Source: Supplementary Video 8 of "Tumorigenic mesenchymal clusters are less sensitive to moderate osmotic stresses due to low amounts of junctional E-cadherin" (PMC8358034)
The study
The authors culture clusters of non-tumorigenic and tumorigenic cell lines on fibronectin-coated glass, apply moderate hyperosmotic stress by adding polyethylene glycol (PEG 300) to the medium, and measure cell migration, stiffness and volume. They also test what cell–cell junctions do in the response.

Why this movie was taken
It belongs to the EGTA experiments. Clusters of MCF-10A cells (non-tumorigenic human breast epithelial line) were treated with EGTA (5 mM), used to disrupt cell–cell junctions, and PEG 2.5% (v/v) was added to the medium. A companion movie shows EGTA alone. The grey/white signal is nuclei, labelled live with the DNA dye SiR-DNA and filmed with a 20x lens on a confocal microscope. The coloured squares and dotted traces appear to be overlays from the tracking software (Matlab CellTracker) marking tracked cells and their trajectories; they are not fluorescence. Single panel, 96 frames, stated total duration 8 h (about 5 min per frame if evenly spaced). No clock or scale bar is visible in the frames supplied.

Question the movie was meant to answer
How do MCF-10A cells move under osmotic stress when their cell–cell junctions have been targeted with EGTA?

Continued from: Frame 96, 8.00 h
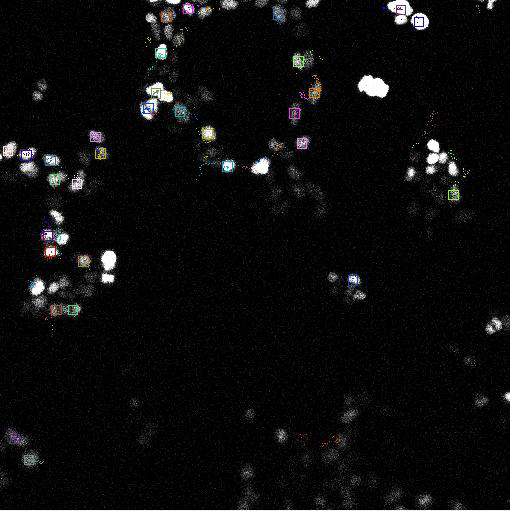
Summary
MCF-10A cells normally couple their movements through calcium-dependent E-cadherin and actomyosin, while integrins grip fibronectin. Here EGTA should weaken cadherin adhesion, and PEG should draw out water and crowd the cell interior. SiR-DNA shows only how the nuclei respond. From the start (0.00 h) the cells sit in loose groups and mostly shift locally, partly through stage drift. Mitosis continues: one cell enters anaphase by 0.34 h, most of the divisions I could follow fall between about 1.0 and 2.9 h, and others follow near 3.4, 3.8, 4.2, probably 4.5, and 5.5 h, so the treatments do not block chromosome segregation. Several bright nuclei that swell and blur are rounded mitotic cells, since they then split. From about 3 h, groups tighten and loosen repeatedly. The lower-left cells aggregate by 6.06 h and separate again by 7.16 h, a central-chain cell switches neighbours by 6.99 h, and the right-hand rosette opens by 8.00 h while the upper knot stays packed. No group scatters.

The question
The movie answers it partly. Under PEG plus EGTA, most MCF-10A cells move over short, confined paths and exchange neighbours within groups. A few go further: the tracked bottom cell travels roughly two nuclear diameters between 0.93 and 3.28 h, probably dividing on the way, and a mitotic cell about three by 2.02 h. Some neighbours shift together at 5.14 h, hinting at residual coupling. Drift-corrected net movement over one hour has a median near a third of a nuclear diameter, close to the EGTA-alone movie and slightly below the movies of PEG alone and of untreated cells. Moves longer than one diameter are rarer here (about 4% against 9% with EGTA alone), so PEG may trim the longest excursions. In MDA-MB-231 cells, PEG 300 slowed migration without stopping it [PMC8242012]. This is one field per condition. The EGTA-alone movie also seems to show this same area, its first frame matching this movie's last frame best, so it may not be an independent control. Division inflates displacement, and junction loss still needs a cadherin or membrane marker.

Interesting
First, divisions bunch: about fifteen of some two dozen, a few only probable, fall between 1.0 and 2.9 h, and mitosis is slow in several cells. One plate lasts about 45 minutes, another about an hour, and one cell stays condensed for about an hour and a half before anaphase. Cells could be leaving a stress-induced G2 delay, or spindle assembly could be slow in crowded cytoplasm. PEG 300 lengthened S/G2/M in MDA-MB-231 cells [PMC8242012]. The dye is a rival for the later fall in divisions, because SiR-DNA itself can cause G2 arrest [PMC5962532] and, with light, impair sister separation [PMC10509460]. I am fairly sure of the bunching and unsure of the cause. H2B and FUCCI reporters, with each treatment alone, would test this.

Second, the upper knot opens and closes repeatedly but never disperses. Its cells may keep calcium-independent contacts or residual cadherin, or share a matrix anchor. I am fairly sure of the rearrangement and unsure of the cause. Imaging E-cadherin and membrane, inhibiting myosin II and washing out EGTA would separate these.

Third, nuclei look smaller and dimmer by 3.28 h than at 0.00 h, with apparent area down by roughly a quarter, mostly within the first hour. This is weak evidence for osmotic water loss, because brightness falls in all the MCF-10A movies and apparent area falls even more in untreated cells. Bleaching or loss of dye signal, focus and division probably explain much of it. Three-dimensional nuclear volume with a stable nuclear-envelope marker, filmed from before PEG is added, would decide.

